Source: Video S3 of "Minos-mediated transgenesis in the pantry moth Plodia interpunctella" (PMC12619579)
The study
The authors inject early embryos of the pantry moth, a white-eyed laboratory strain (wFog), with mRNA for the Minos transposase plus a donor plasmid carrying fluorescent markers, then screen the injected animals and their offspring for marker fluorescence.

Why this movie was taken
It is part of the description of a two-marker plasmid. One cassette is 3xP3::mCherry (red), a widely used marker designed to label eyes/ocelli and glia; the other is FibL::mBaoJin (green), built with a silk-gene promoter. The movie shows a G1 (first generation after injection) larva, given in the caption as fifth instar, under a fluorescence stereomicroscope with a red (RFP) filter set only, so red is mCherry signal plus any autofluorescence of the body; the green channel is not shown. Single panel, viewed through the cuticle, played at real-time speed. No clock is printed; the scale bar reads only "100 pixel", so the physical scale is not known.

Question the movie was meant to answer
Where in the body of a transgenic larva can red fluorescence be seen through the cuticle, and how bright is it in different places?

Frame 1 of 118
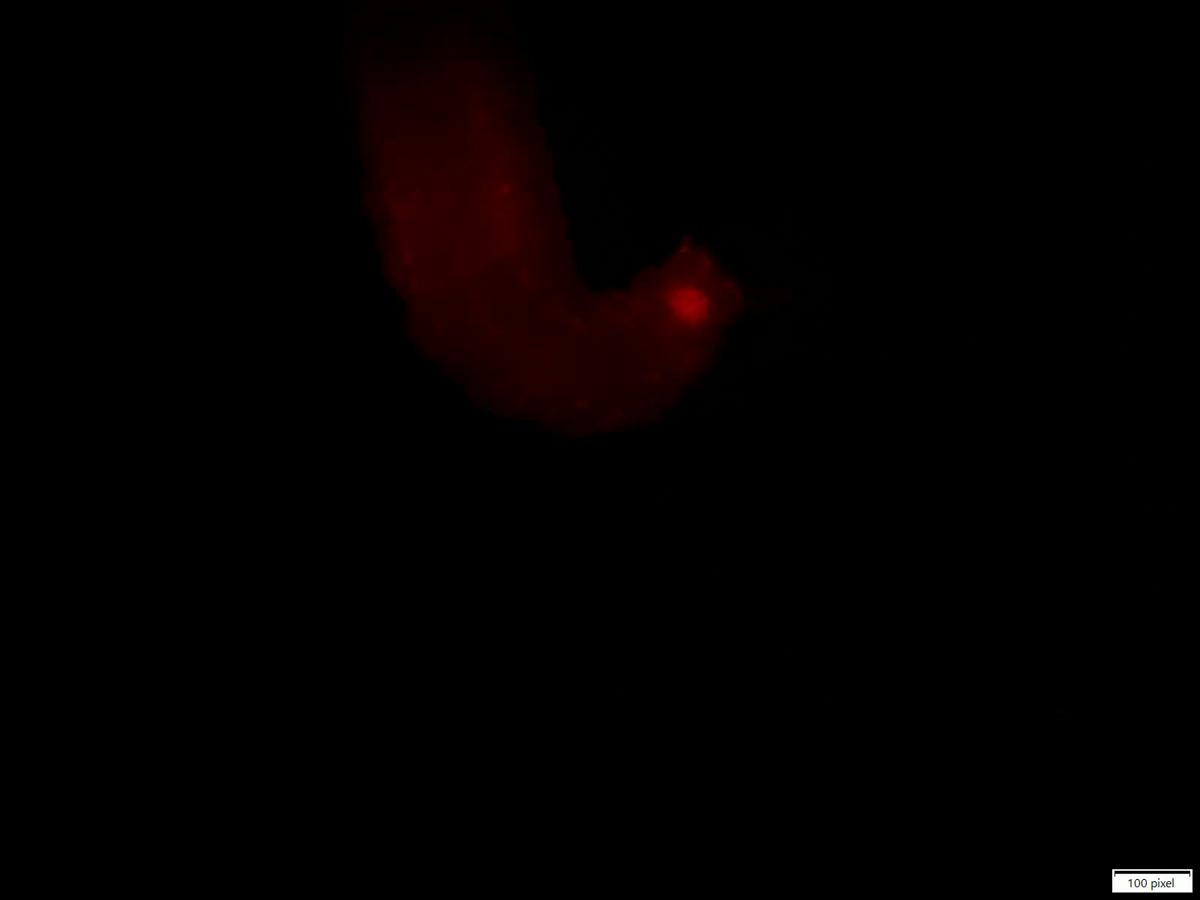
This larva carries a Minos insertion inherited through the germ line of its injected parent, so its cells should hold the marker cassette and only some should switch it on. The 3xP3 promoter is an array of binding sites for Pax6-type transcription factors; in earlier Plodia lines it marked the stemmata and the ganglia of the nervous system, probably through glia (PMC9816379). A caterpillar sees with stemmata, a small cluster of simple eyes on each side of the head, wired by a nerve to the brain further back. The white-eyed strain lacks screening pigment that could hide mCherry in the eyes. The movie asks which of these tissues shine through the cuticle, and how strongly.

At the start, the larva bends its soft body into a hook, which caterpillars do by shortening body-wall muscles on one side against pressurised hemolymph. One compact source just behind the narrow tip is the largest bright structure. In other larvae with the same two cassettes, mCherry makes a patch in this place, joined by a fine nerve on each side to a bright ocellus. The tip is therefore almost certainly the head, and the source is most likely the brain, although its blurred outline here does not show lobes. The trunk's faint, fairly even glow could be cuticle, fat body or gut autofluorescence, or weak mCherry.

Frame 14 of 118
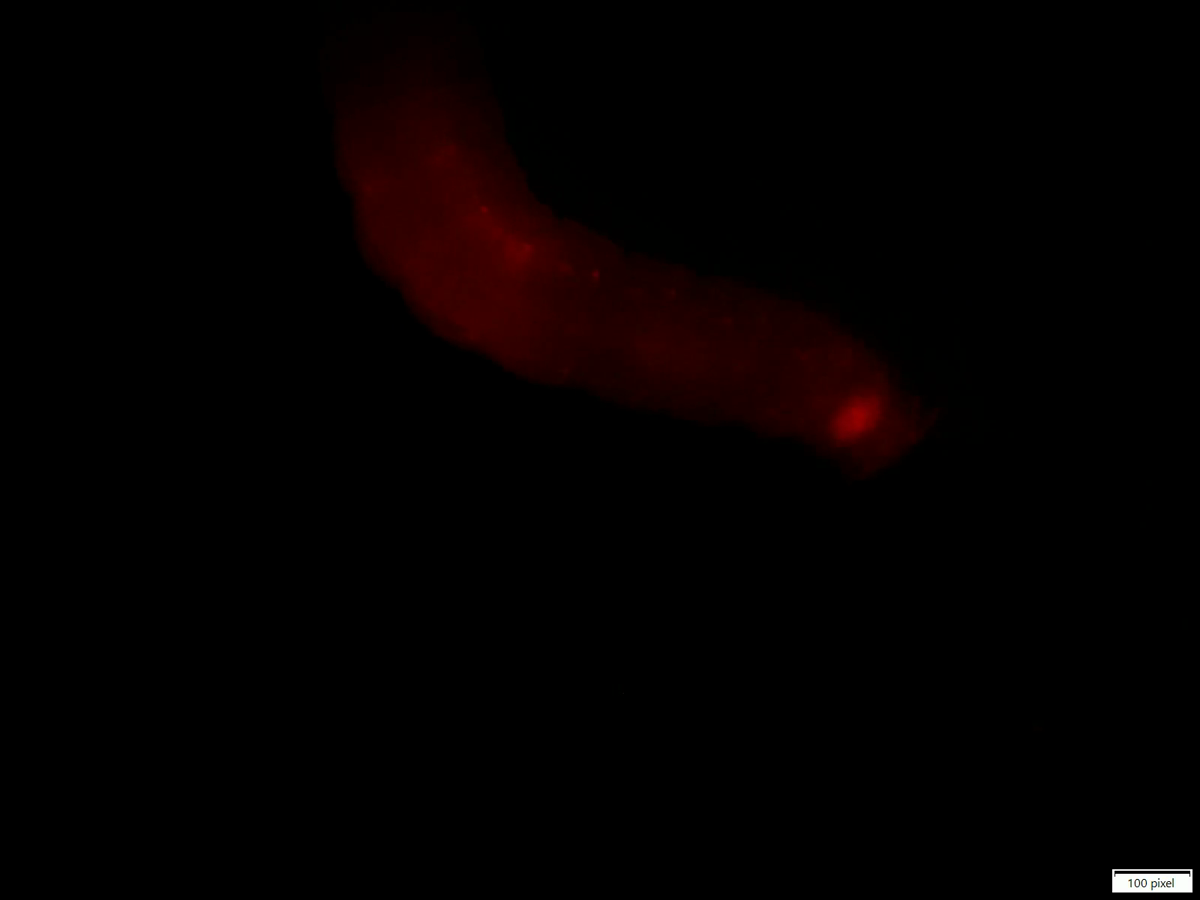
The larva sweeps its head in a wide arc while the body behind the bend stays nearly in place. It opens the hook slightly, curls back tighter than before, then swings the front segments out until they are almost straight and bend a little the opposite way. Body-wall muscles probably shorten on one flank and then relax as the other side takes over, with prolegs possibly anchoring the rear. Cabbage white caterpillars explore in this way, holding on with the middle and rear body while the front segments bend (PMC12015574).

The bright source keeps its place just behind the tip throughout, so it belongs to a fixed internal structure, most likely the brain. It changes from a round spot to a band across the body and back to a compact patch, far too fast for new mCherry to be made and mature. The band appears only while the head is sweeping quickly, so it is mostly motion smear and gives no evidence for separate lobes or eyes. The trunk stays much dimmer, with faint specks near the bend whose tissue is unresolved.

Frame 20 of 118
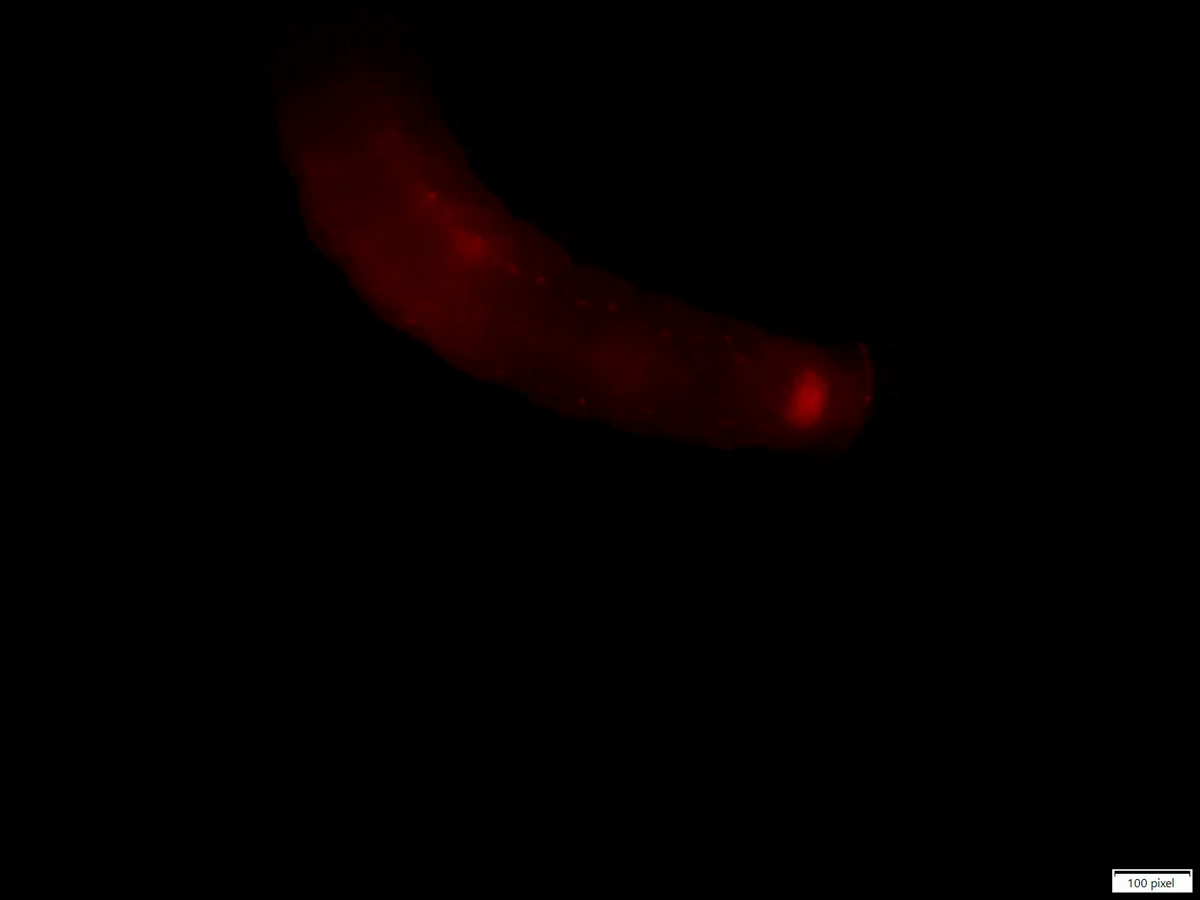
The larva now reverses the bend of its head. The head curls toward the opposite flank, holds that curl briefly, then straightens. Segmental muscles on the two flanks probably alternate, with hemolymph pressure keeping the body stiff. The whole trunk also drifts toward the tail, but specks on the dish drift the same way by at least as much, so the larva is being carried by the dish rather than retreating.

A thin bright arc and small bright points appear at the rim of the head as it turns. In other larvae with these cassettes the rim of the head carries mCherry-bright stemmata and the fine nerves that join them to the brain, so these points and arcs are probably the same structures, drawn out by the turn; autofluorescence from the edge of the head capsule could add to them. The main source stays compact and single, as a brain deep behind the eyes would.

A row of small spots along one flank travels with the trunk, so they belong to the animal. Peripheral glia at sensory organs could express mCherry there, but bristle bases can autofluoresce too.

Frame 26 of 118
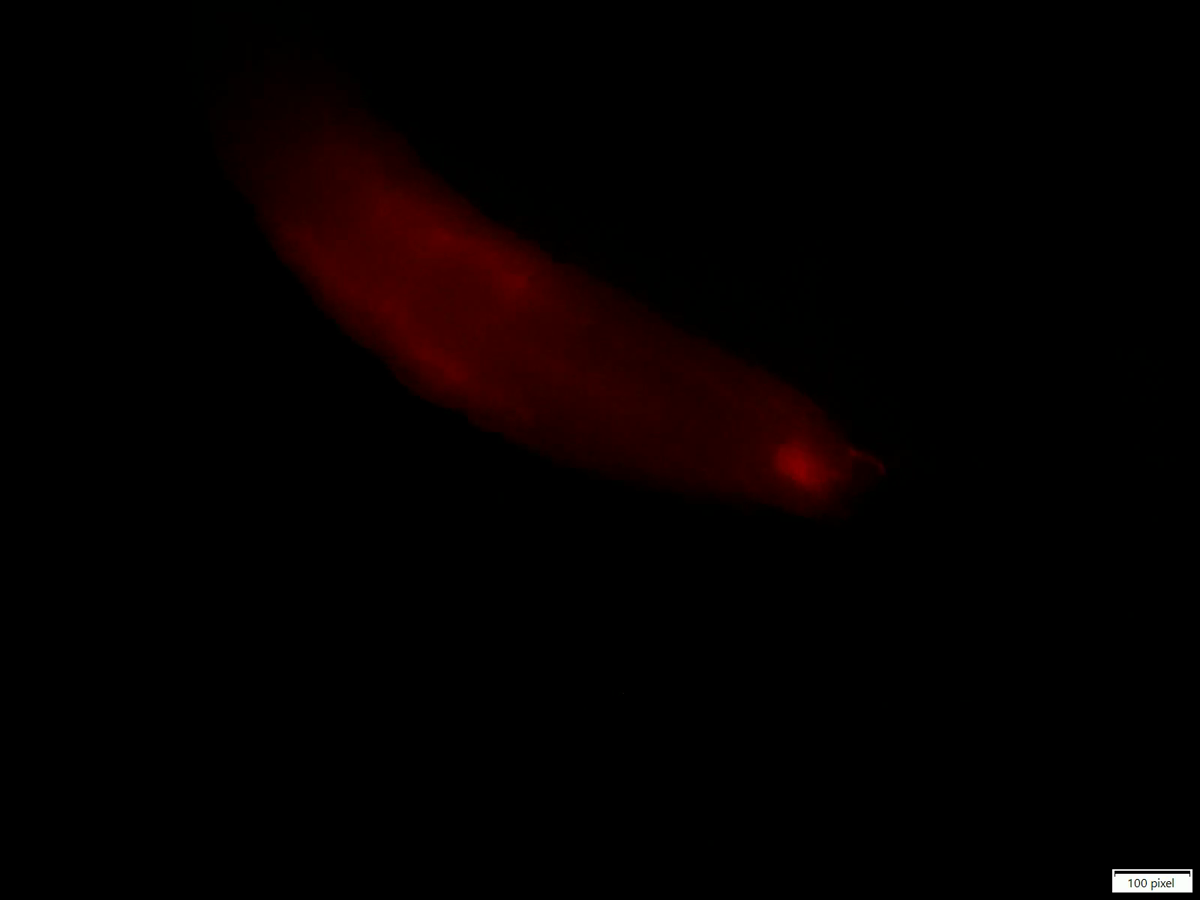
The larva straightens its front end and begins a forward crawling step. Its trunk broadens by about a quarter and blurs while the head stays small and sharper, as expected when longitudinal muscles shorten a fluid-filled body and push it out of the focal plane. The dish is still drifting toward the larva's tail, so the trunk gains more ground than its path in view suggests.

As the head turns, the source resolves into a notched, roughly two-lobed patch before it blurs again. This is the shape expected of mCherry in the paired lobes of a brain. A dim strand runs forward from near the source to a brighter point at one side of the tip. The strand and its bright end match the nerve and stemmata of one side in other larvae with these cassettes, so the eyes and the brain probably show as separate mCherry sites here.

The small spots appear along both flanks, at repeated intervals, before fading with the trunk's focus. That supports repeated structures near the cuticle, such as bristle or sensory-organ bases, with glial mCherry or autofluorescence both possible.

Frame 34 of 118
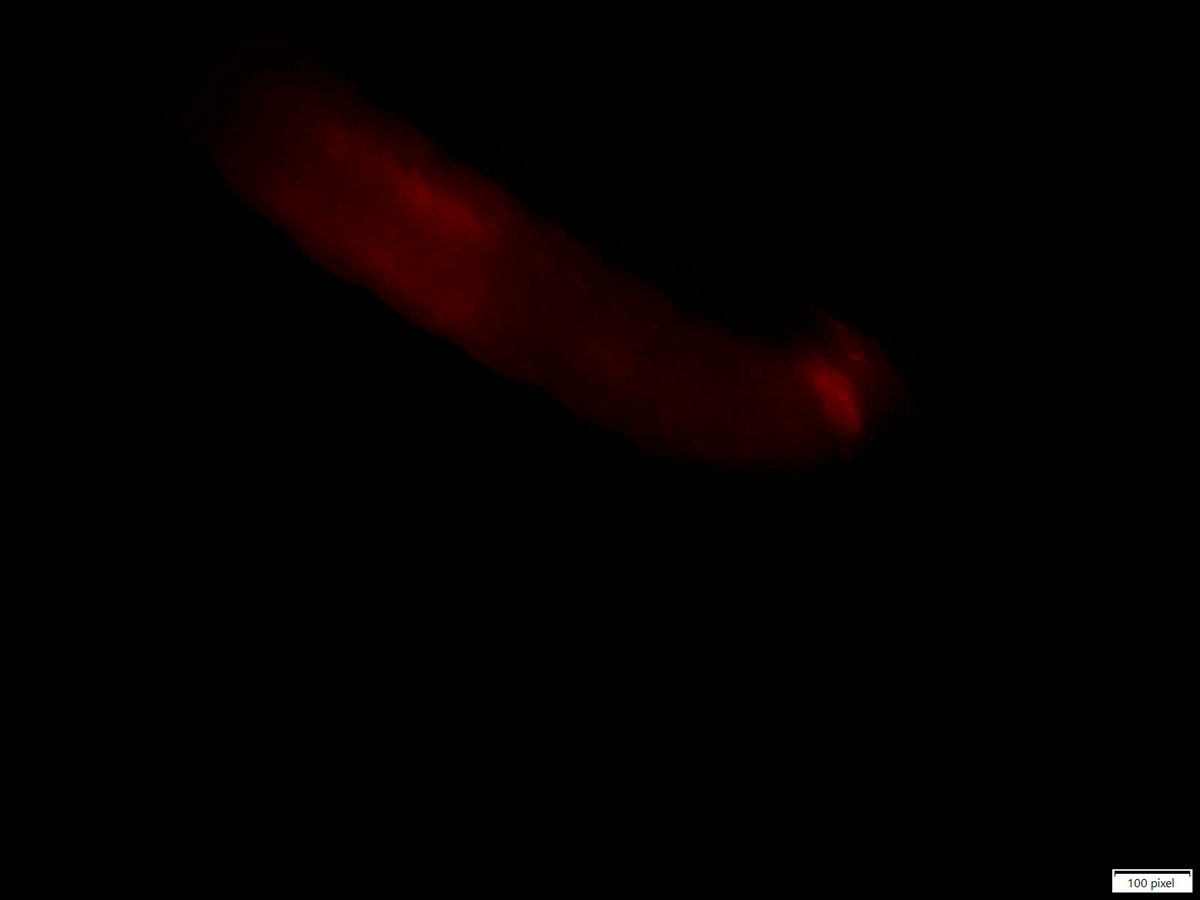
The larva completes its first forward step and then swings its head. The head pushes out by almost one body width as the segments behind it slim and lengthen, probably because hemolymph pressure stretches them as longitudinal muscles relax. The head then bends toward one flank and sweeps through the midline to the other. The trunk appears to slide back during this swing, but dish specks move the same way by a similar amount, so the trunk is braced and keeps its ground.

Just after the push, a bright point at one side of the head carries a short, curved strand toward the source, and a fainter strand shows on the other side. This paired layout suits stemmata joined by their nerves to the brain. The source changes from two joined lobes to a compact patch and then to a band as the head sweeps, the band being mostly smear.

With the trunk in better focus, its glow is clearly uneven. A brighter stretch in the abdomen ends at an abrupt front edge, with a long streak along one flank. Its place, edge and streak match the FibL-driven silk-gland signal seen in another larva with these cassettes. In Plodia, FibL transcripts are confined to the posterior silk glands, which lie beside the gut in abdominal segments three to five (PMC12661448). mCherry switched on there by the neighbouring FibL promoter is therefore the best reading, with mBaoJin leakage and gut autofluorescence possible additions.

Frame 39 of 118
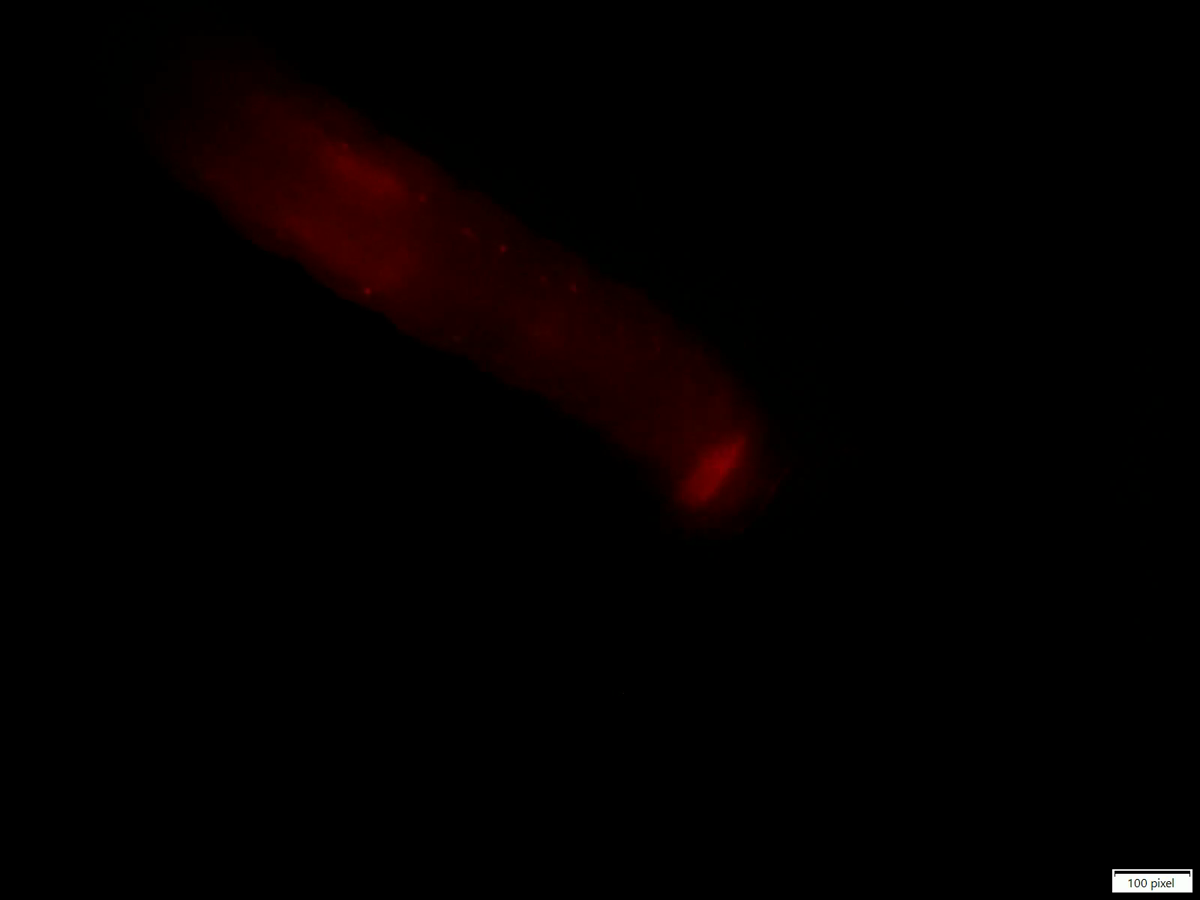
The larva carries its head through another side-to-side swing, first tightening the curl toward one flank, then sweeping quickly through the midline to bend the other way. The trunk straightens and drifts toward the tail, but specks on the dish drift with it by the same amount, so the trunk stays braced while flank muscles near the head alternate.

The source is compact in the tight curl, then becomes a band across the body as the head uncurls quickly, so much of that width is probably smear. In another larva with these cassettes, imaged for the silk marker, the plates behind the head look darker than the body around them, which argues against an autofluorescent shield as the source.

In the curl, a bright point on one side of the head trails a curved strand back toward the source, with a second, fainter point at the front of the tip. During the sweep these draw out into one line along the rim. They are most likely stemmata and their nerve rather than cuticle edge.

Spots sharpen again along both flanks as focus returns. The brighter trunk stretch now seems to hold a patch on each side, as expected for the two posterior silk glands lying beside the gut.

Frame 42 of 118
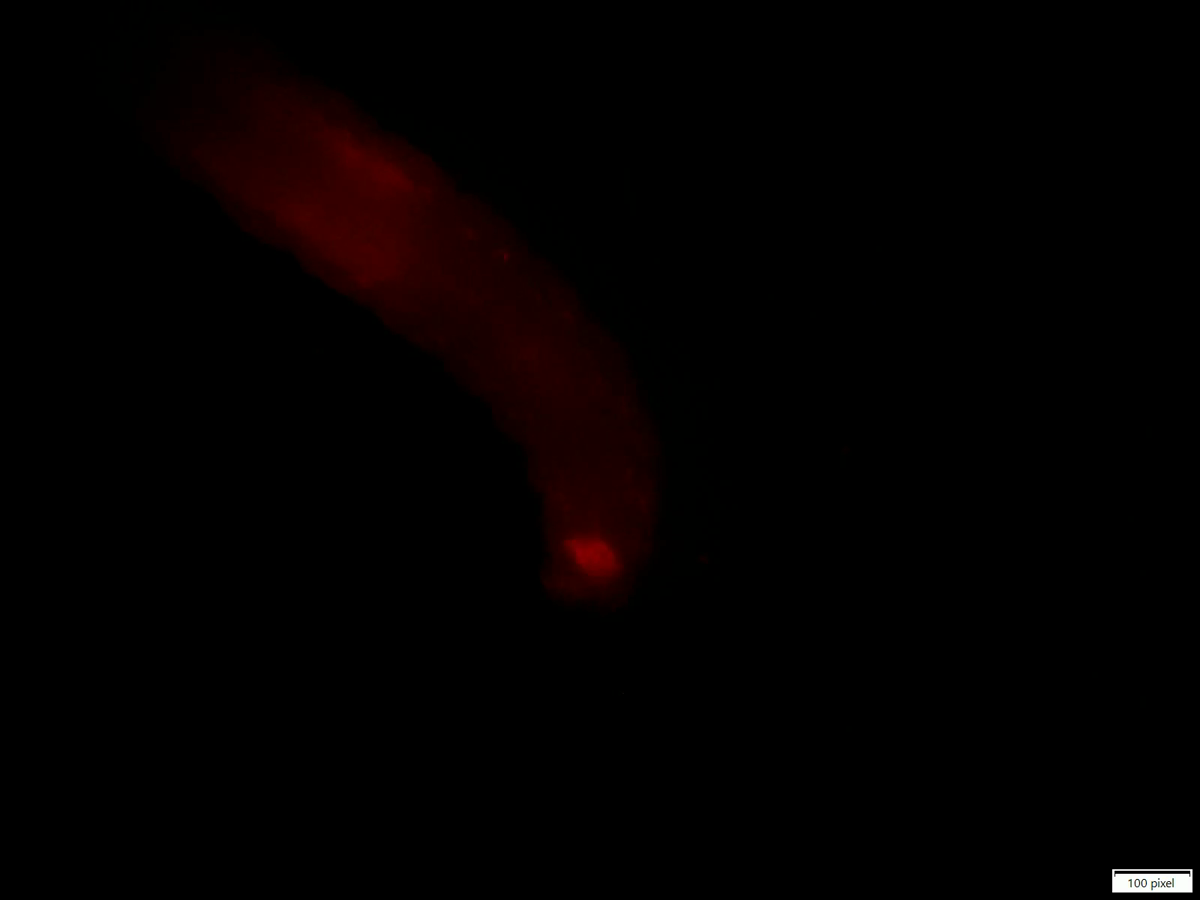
The larva continues the same swing, and the bend spreads from the head well into the trunk while the brighter stretch further back hardly moves. Specks on the dish are still over most of this interval, so the rear part really is braced. Longitudinal muscles on the inner flank are probably shortening over more segments. The head sweeps quickly at first, then slows to a near stop as it curls.

The crosswise band of the source lies along the direction of travel and shrinks as the head slows, so much of its width was motion smear. Once the head slows, the source is a compact, irregular patch about half the body's width, with the dim tissue of the head beyond it. A brain seen through the cuticle behind the head fits that. The stemmata are not visible in this view, probably because they lie at the edge of the head, out of focus or turned away.

The paired trunk patches keep their place, as silk glands lying beside the gut should.

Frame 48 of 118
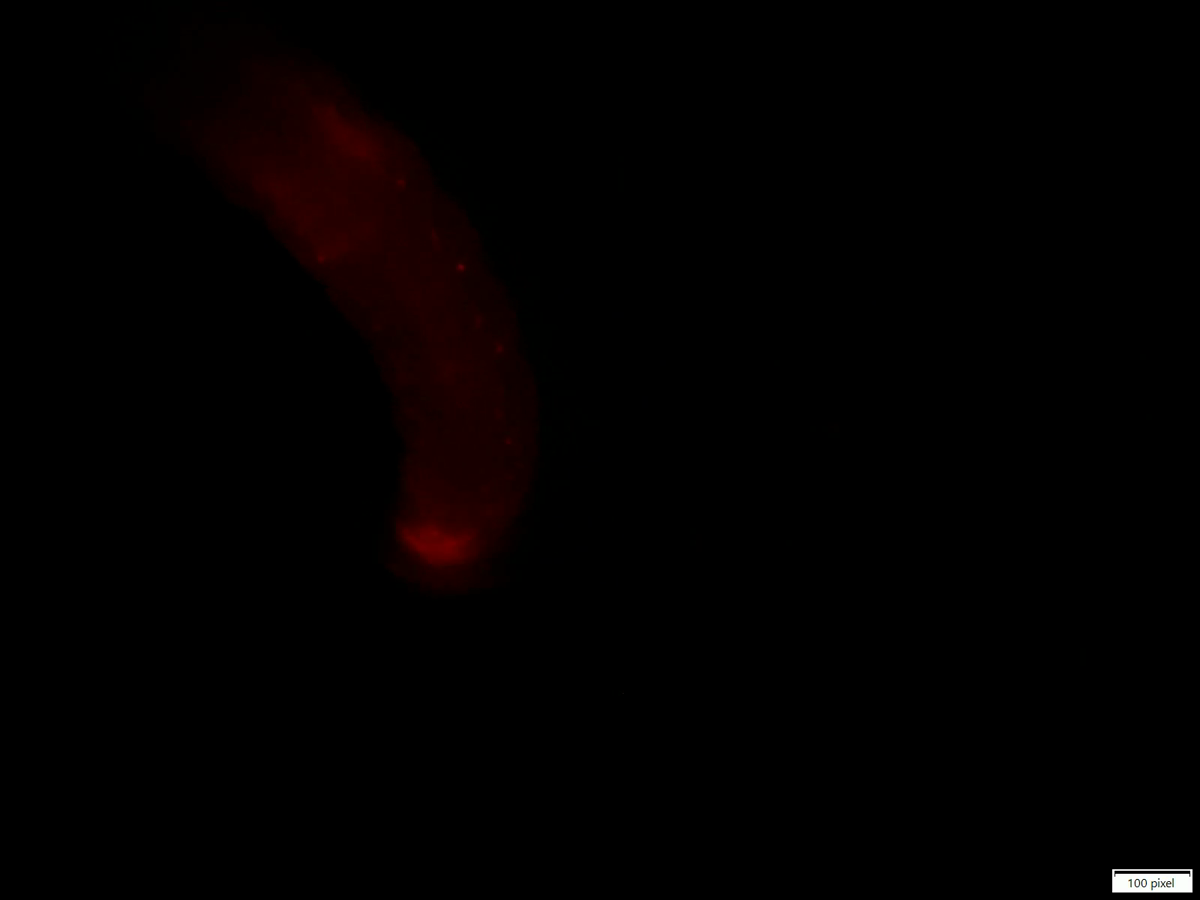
The larva tightens its curl until the head points back toward the trunk, then partly releases it while the trunk carries on toward the inner flank. Flank muscles near the head probably shorten and then relax, while segments further back keep the broader bend, so the two regions seem controlled somewhat independently.

At the tightest curl a very bright point stands out on the rim of the head, on the inner side of the curl, and peaks at least as bright as the source. It lies on the opposite side of the head from the point seen most clearly after the first forward push, so the two are probably the left and right stemmata. In the frames before, when the head is still moving, the point is drawn out into a line.

The source is compact in the curl and becomes a crescent across the body on release, when the head turns fast.

The trunk spots are now sharp and recur at roughly even intervals along the outer flank, probably one per segment. Spiracle rims join bristle bases and sensory-organ glia as candidates.

